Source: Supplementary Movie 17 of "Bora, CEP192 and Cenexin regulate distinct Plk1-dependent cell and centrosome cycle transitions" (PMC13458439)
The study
The authors use siRNA to deplete three proteins that help activate Plk1 (Bora, Cep192 and Cenexin), singly or together, in hTERT-RPE1 cells, a non-transformed human line, and ask what each contributes to the cell and centrosome cycles.

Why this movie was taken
It is the triple-depletion condition (siBora + siCep192 + siCenexin) in a set of live recordings used to time S phase; other movies show control, single and double depletions. Cells carry endogenously tagged mRuby-PCNA, a replication protein whose nuclear pattern (diffuse or punctate, with puncta marking active replication forks) is used to tell cell-cycle phases apart. The methods also list SiR-tubulin (microtubules) and SPY505-DNA (DNA). The colours are not stated for this movie; red is probably PCNA, and blue and green probably DNA and microtubules, but this is unsure. Single panel, widefield, one image every 10 min; the printed clock (h:min) runs from 00:00 to 14:00. Scale bar 5 µm.

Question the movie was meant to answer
How does the nuclear PCNA signal behave over time in cells lacking all three proteins, and how long does S phase take?

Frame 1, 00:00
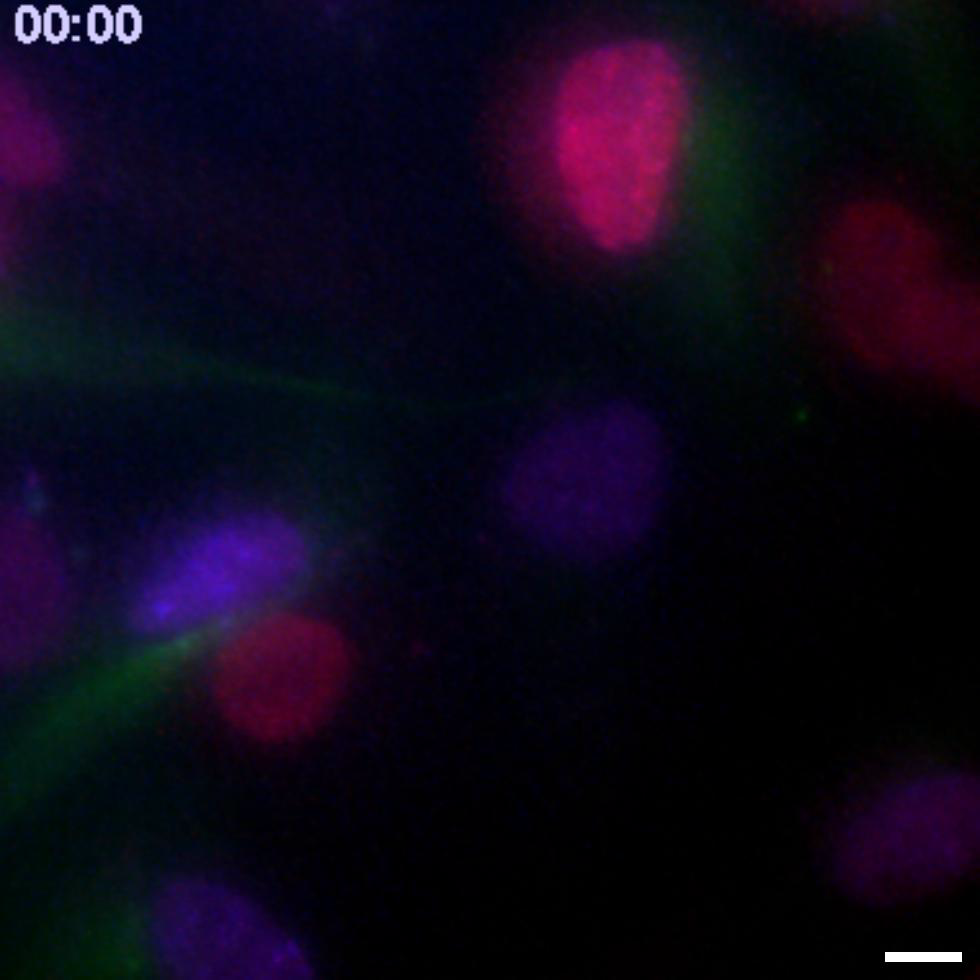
These are RPE1 cells, each carrying tagged PCNA, the sliding clamp that encircles DNA and holds polymerases on the template. In G1, PCNA is normally diffuse in the nucleus. During S phase it gathers at replication sites, as many fine puncta early and fewer, larger ones late. It turns diffuse again in G2 and spreads through the cell when the nuclear envelope breaks down. Plk1 is best known for driving mitotic entry and centrosome maturation: Bora helps Aurora A activate it, Cep192 recruits both kinases to centrosomes, and Cenexin binds Plk1 at the mother centriole. With all three depleted, the movie asks whether replication starts, how long it lasts and what follows.

The population is in interphase and not synchronised: every visible nucleus is intact, none shows condensed chromosomes, and no spindle is visible. PCNA (probable channel assignment) differs strongly between nuclei. The brightest has a finely mottled signal, possibly early S phase, though widefield blur makes this uncertain. The small round nucleus beside an elongated neighbour holds smooth, moderate PCNA without clear foci, so it is in G1 or G2; its size, about 9 µm, slightly favours G1. Several others have mostly DNA signal and little PCNA, perhaps G1 or quiescent cells. One frame cannot settle any of these phases.

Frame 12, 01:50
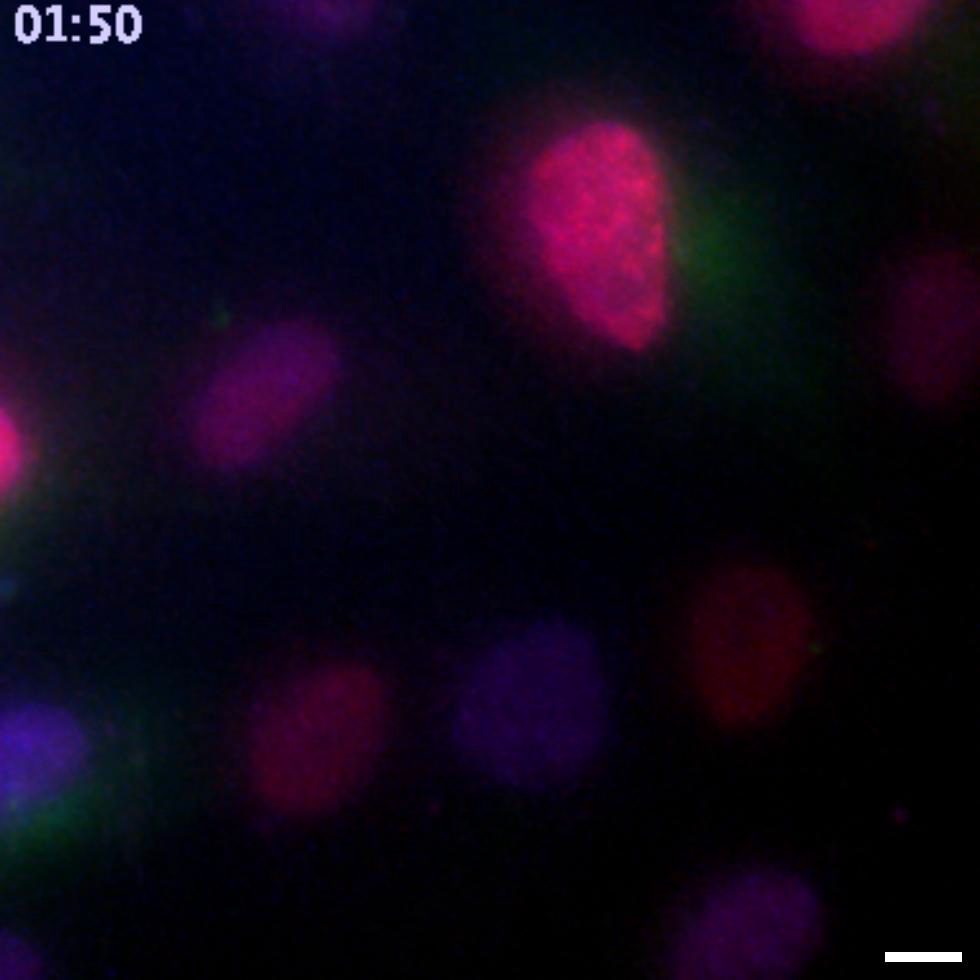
The brightest PCNA nucleus is probably replicating DNA. Its mottling persists, and by 01:50 it has become grainier, with brighter specks and darker patches, probably nucleoli. That pattern fits PCNA gathering at many replication sites in early to mid S phase, which would mean the triple depletion does not prevent replication. Blur and focus could sharpen the texture too, and S-phase onset was not captured, so its length cannot yet be timed.

The small round nucleus stretches into an oval, mostly in the first 40 minutes, while its PCNA stays smooth and dims. Spreading of a young G1 cell would flatten and elongate a nucleus this way, so G1 remains favoured, though migration could also reshape it.

The cells are motile: neighbouring nuclei move in different directions, and one low-PCNA nucleus separates from its partner and travels about 25 µm, so its cell is probably crawling. No followed nucleus condenses its chromosomes or divides.

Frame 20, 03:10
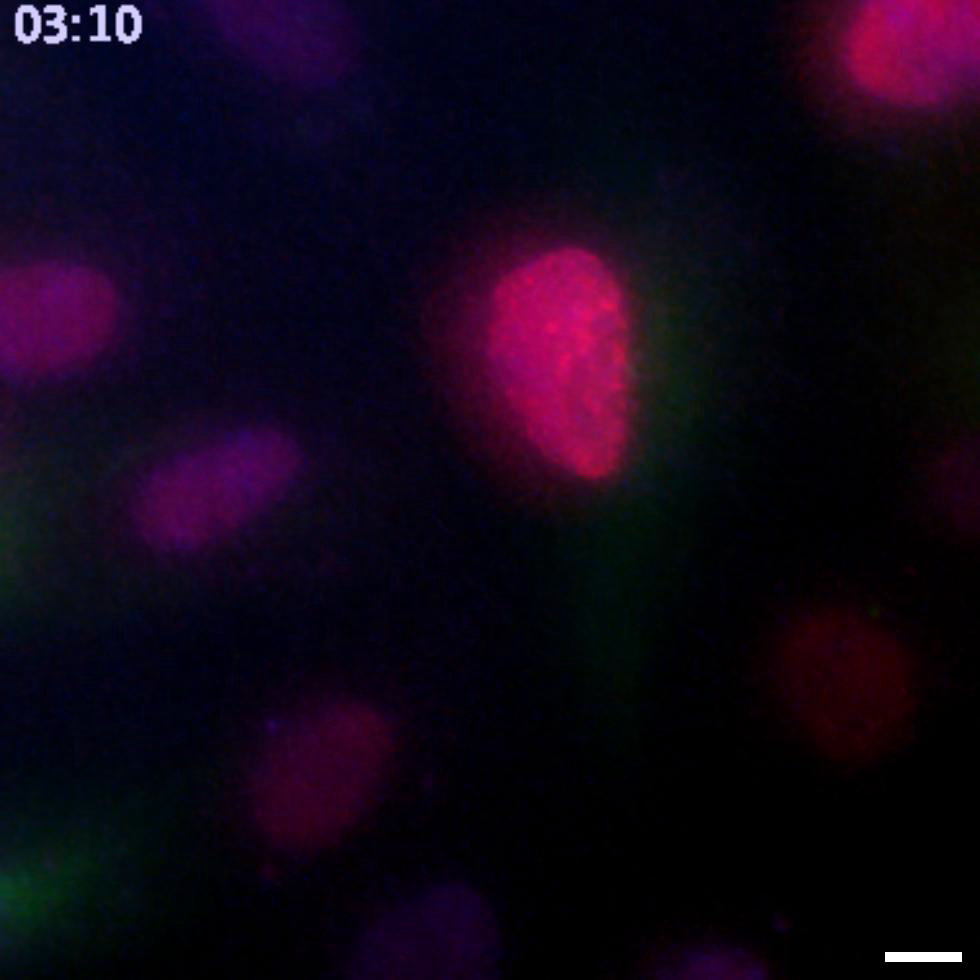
The brightest nucleus is most likely still in S phase. Its PCNA now resolves into discrete foci that recur from frame to frame above the diffuse nuclear pool. This strengthens the earlier reading that replication can proceed despite depletion of all three proteins. Each focus probably marks a cluster of active forks. The specks remain numerous and small, without the few large foci typical of late S phase, so early to mid S is plausible. PCNA has therefore looked punctate for at least 80 minutes, possibly over three hours if the initial mottling was also replication; neither end of S phase has been seen.

This nucleus also travels about 8 µm while keeping its shape, so its cell is probably crawling. Faint microtubule signal (probable assignment) stays beside it and intermittently extends in the direction of travel.

The smaller oval nucleus stops elongating, staying about 11 by 8 µm, so its earlier spreading has probably finished. Its PCNA stays smooth and keeps fading slowly, showing no sign of starting replication. No visible nucleus enters mitosis.

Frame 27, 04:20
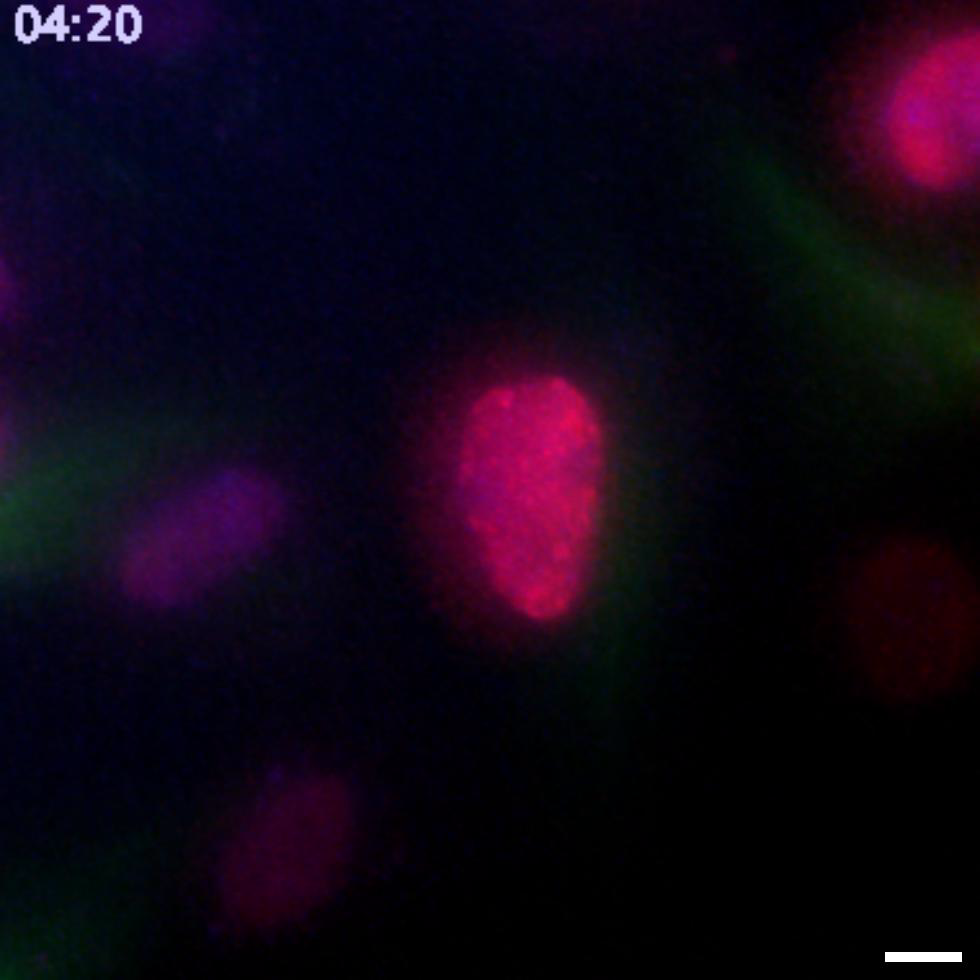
The brightest nucleus is still replicating, and its PCNA pattern may be moving from mid toward later S phase. Foci become more conspicuous from about 03:20 and many sit along the nuclear edge, where a rim of specks persists to 04:20. In other mammalian cells, replication shifts in mid S to chromatin at the nuclear periphery and around nucleoli, so these forks are probably copying later-replicating DNA. Many small foci remain in the interior and widefield focus varies, so the stage is tentative. PCNA has now looked punctate for about 150 minutes, or over four hours if the initial mottling was replication. Even four hours would be within a normal RPE1 S phase of roughly 6–9 hours, so there is no evidence yet of prolongation.

The nucleus travels another 9 µm or so, toward the side where faint microtubules had extended, which supports crawling. The low-PCNA nuclei stay smooth, without signs of starting replication, and no visible cell enters mitosis.

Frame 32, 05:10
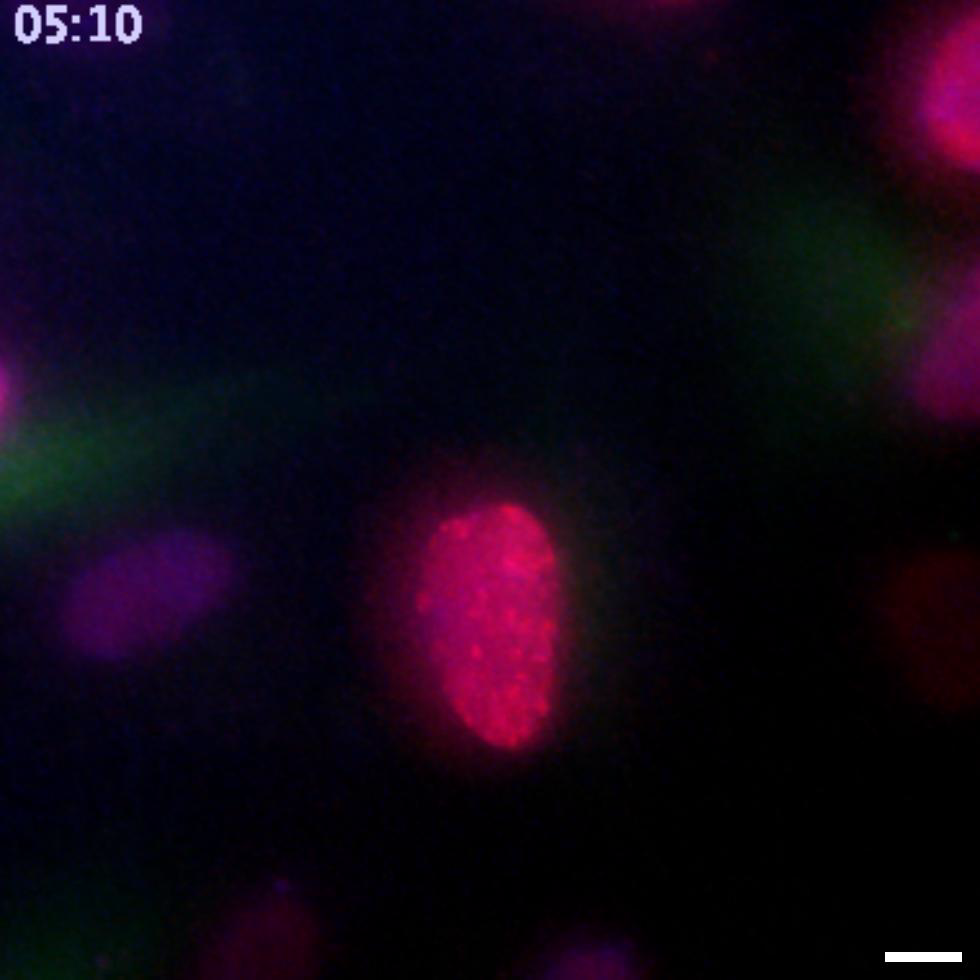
The brightest nucleus is still in S phase and is probably moving from mid into late S. Its PCNA, still fine and crowded at 04:20, gathers from about 04:50 into more distinct, well-separated foci, clearest at 05:10. This strengthens the earlier reading: as most chromatin finishes copying, the remaining forks cluster in late-replicating domains. Foci persist along the rim, and others now stand out within the outline; these could lie around nucleoli or on the nucleus's upper or lower surface, which widefield cannot separate. Better focus could sharpen them, but the trend holds over several frames. The foci have not yet merged into the few large patches of very late S.

PCNA has been punctate for about 200 minutes, or over five hours counting the initial mottling, still within a normal S phase.

The cell keeps crawling, carrying its nucleus about 9 µm. Neighbouring nuclei move by different amounts and in different directions, so stage drift alone cannot explain this. Low-PCNA nuclei remain smooth, and no visible cell enters mitosis.

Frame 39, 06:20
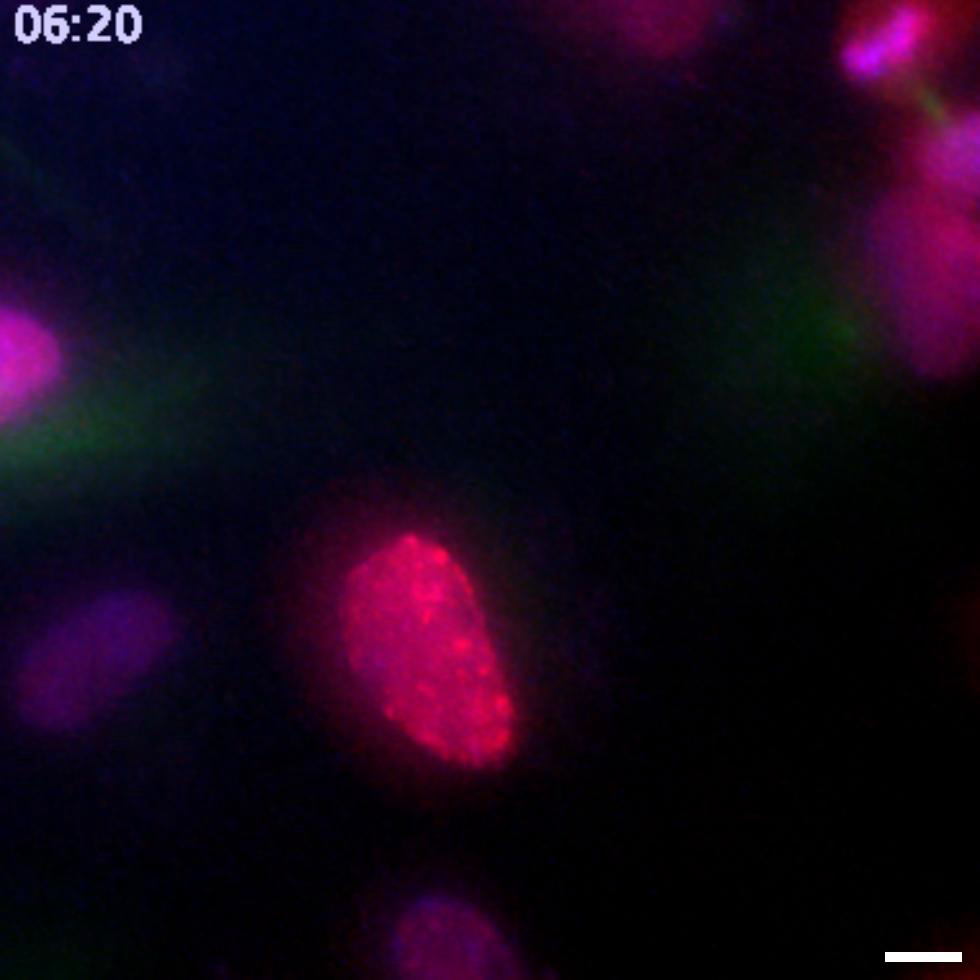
A cell at the edge of the field has gone through mitosis, the first division seen here, so this triple-depleted population can still divide. Its nucleus had been PCNA-rich without clear foci since it came into view, as expected in G2. PCNA becomes compact and bright by 05:30, probably from rounding. By 05:40 its DNA has condensed and PCNA has spread around the chromosomes as a diffuse haze, as expected once the nuclear envelope breaks down. Microtubules brighten beside the chromosomes at the same time, so a spindle is probably assembling. At 06:20 a compact chromatin bar lies about 8 µm from a second DNA mass, with a thin microtubule bundle between them, probably the midzone of late anaphase or telophase. PCNA is already concentrated on the bar, probably because a nuclear envelope is re-forming and importing it. Condensation to separation took roughly 40 minutes, with no long arrest. Residual Plk1 activators, or incomplete depletion in this cell, could explain this; the partly cropped view hides spindle quality.

The brightest nucleus remains in mid-to-late S. Its PCNA foci become coarser and stand out more, many along one edge and pole, without merging into large patches. They have persisted about 270 minutes, or over six hours counting the initial mottling, still within the normal range.

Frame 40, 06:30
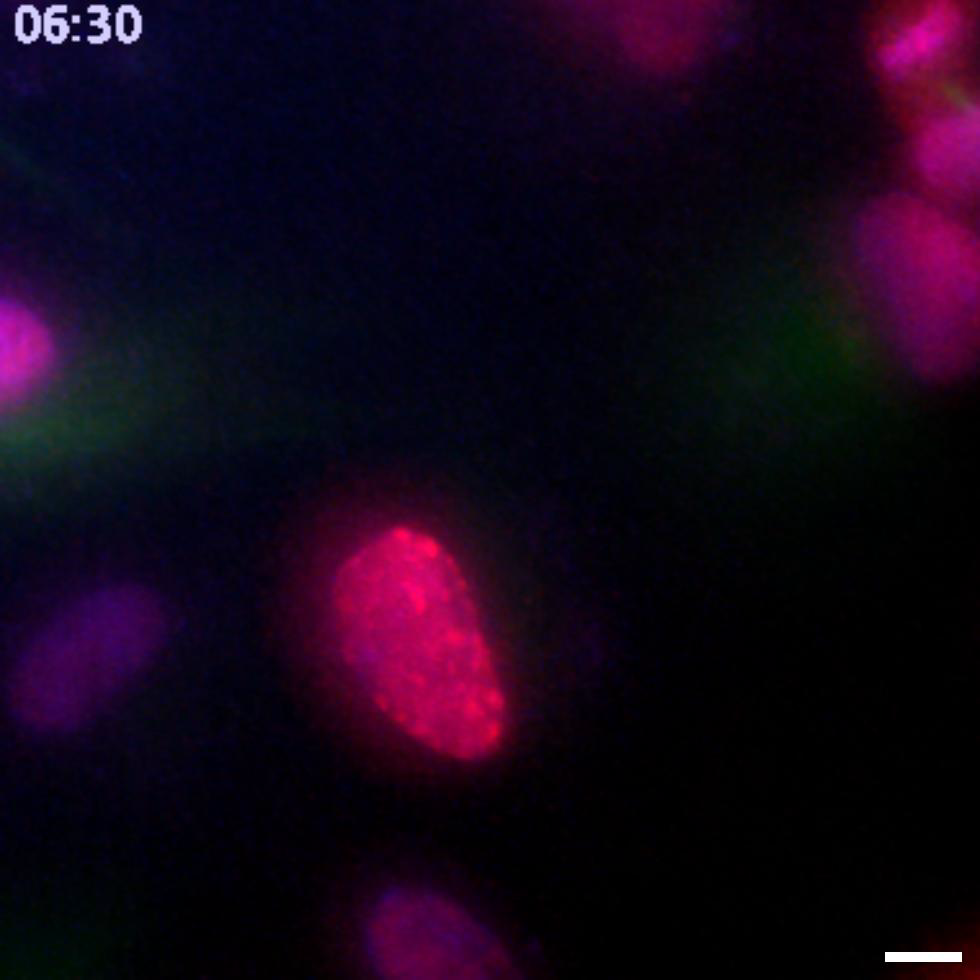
The dividing cell at the field edge appears to be finishing mitosis. Its chromatin bar is still compact but dimmer and less sharply defined, as early decondensation in telophase would look, although a small focus change could do the same. PCNA stays concentrated on the bar, above a fainter cytoplasmic haze, and follows the outline of the DNA much more closely than it did around the condensed chromosomes at 05:40–06:00. A daughter nucleus is therefore probably re-forming and importing PCNA. The microtubule bundle persists beside it, consistent with a midzone being compacted as the cell divides. The second DNA mass is smoother and rounder than the bar, so a neighbour's interphase nucleus is not excluded. However, it lies where the dividing cell was at 06:10 and the bundle runs to it, which favours the sister, perhaps seen face-on or out of focus.

The brightest nucleus remains in mid-to-late S. Its PCNA foci at both poles and one interior cluster look slightly coarser, which fits forks clustering in late-replicating chromatin, but one frame is within focus variation. Foci have now persisted about 280 minutes, or six and a half hours counting the initial mottling, with no end yet.

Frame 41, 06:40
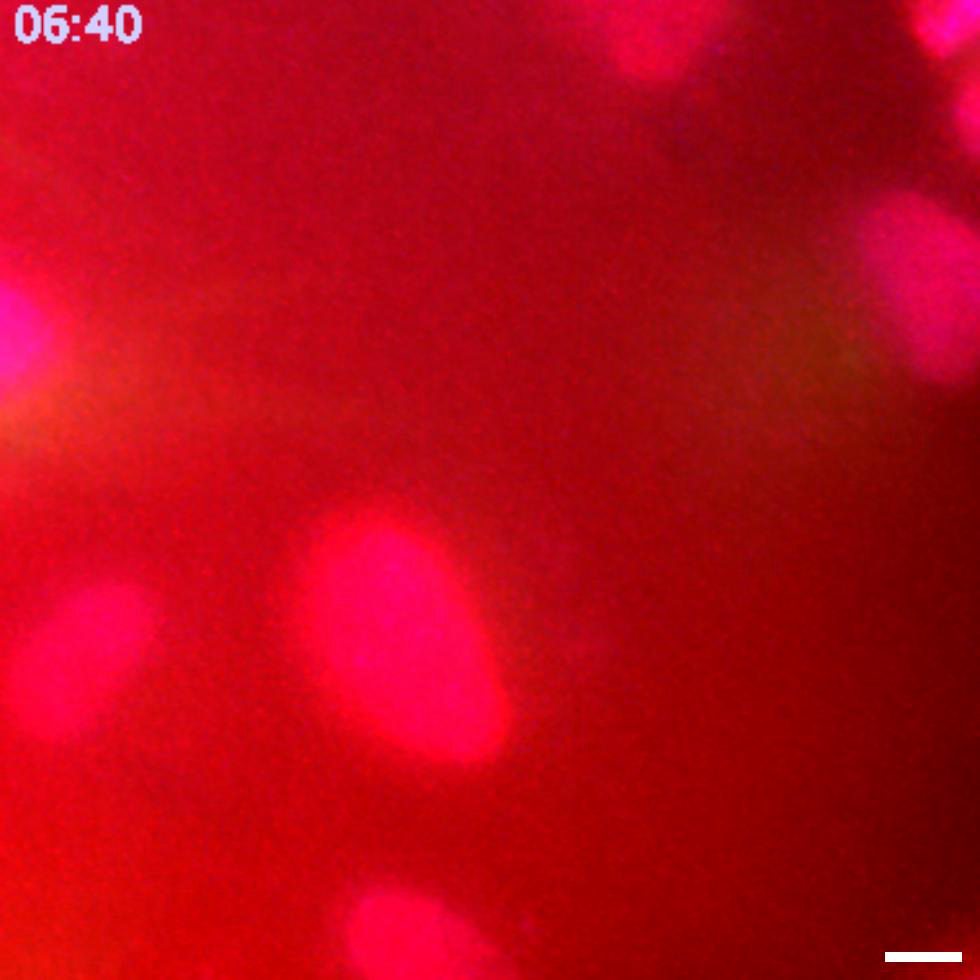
The cells probably did not change their PCNA in this interval. The signal in that channel rises everywhere at once, including the cell-free space and nuclei that had little PCNA, so this is most likely stray light or an exposure fault rather than PCNA being made or released. The disappearance of foci from the brightest nucleus therefore cannot be read as the end of S phase: the raised background, saturation and possibly defocus would hide them. Its oval outline persists in nearly the same place, with no sign of chromosome condensation, so entry into mitosis is unlikely. S phase in this cell remains open-ended until the foci can be checked again.

At the field edge, the compact chromatin bar and the second DNA mass both move outward by roughly 2–3 µm, while the interphase nucleus next to them stays put. Moving together modestly favours their being sisters in one dividing cell, though neighbours in contact could be dragged along too. Whether PCNA has re-entered the daughter nuclei cannot be judged here.

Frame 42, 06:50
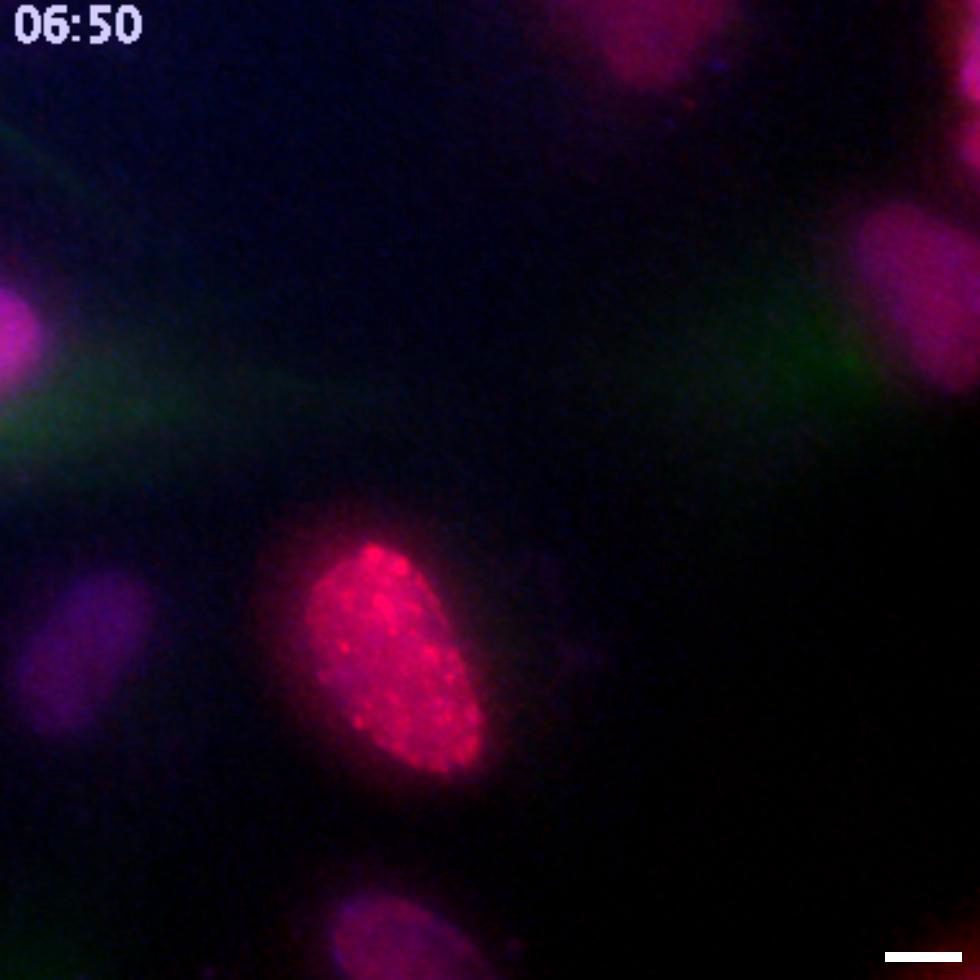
The brightest nucleus was still replicating through the previous frame's flare: its PCNA foci are back at 06:50, while signal in the cell-free space has fallen to its usual level. So rapid a return supports an imaging fault rather than a burst of PCNA, and rules out reading the lost foci as the end of S phase. The foci are sharp and uneven in size. Coarser ones sit at one pole and in an interior cluster, with smaller ones along the rim, much as at 06:30. This fits forks clustering in late-replicating chromatin, but many small foci remain, so S phase is not visibly ending. PCNA has been punctate for about 300 minutes, or nearly seven hours counting the initial mottling, which is still no evidence of prolongation.

The neighbouring low-PCNA nucleus is again dim and smooth, with no sign of replication. At the field edge the dividing cell has mostly left view, but the visible margins of both DNA masses hold concentrated PCNA, with a dimmer gap between them. That suggests both are daughter nuclei that have taken PCNA back in, although the cropping leaves this short of proof.

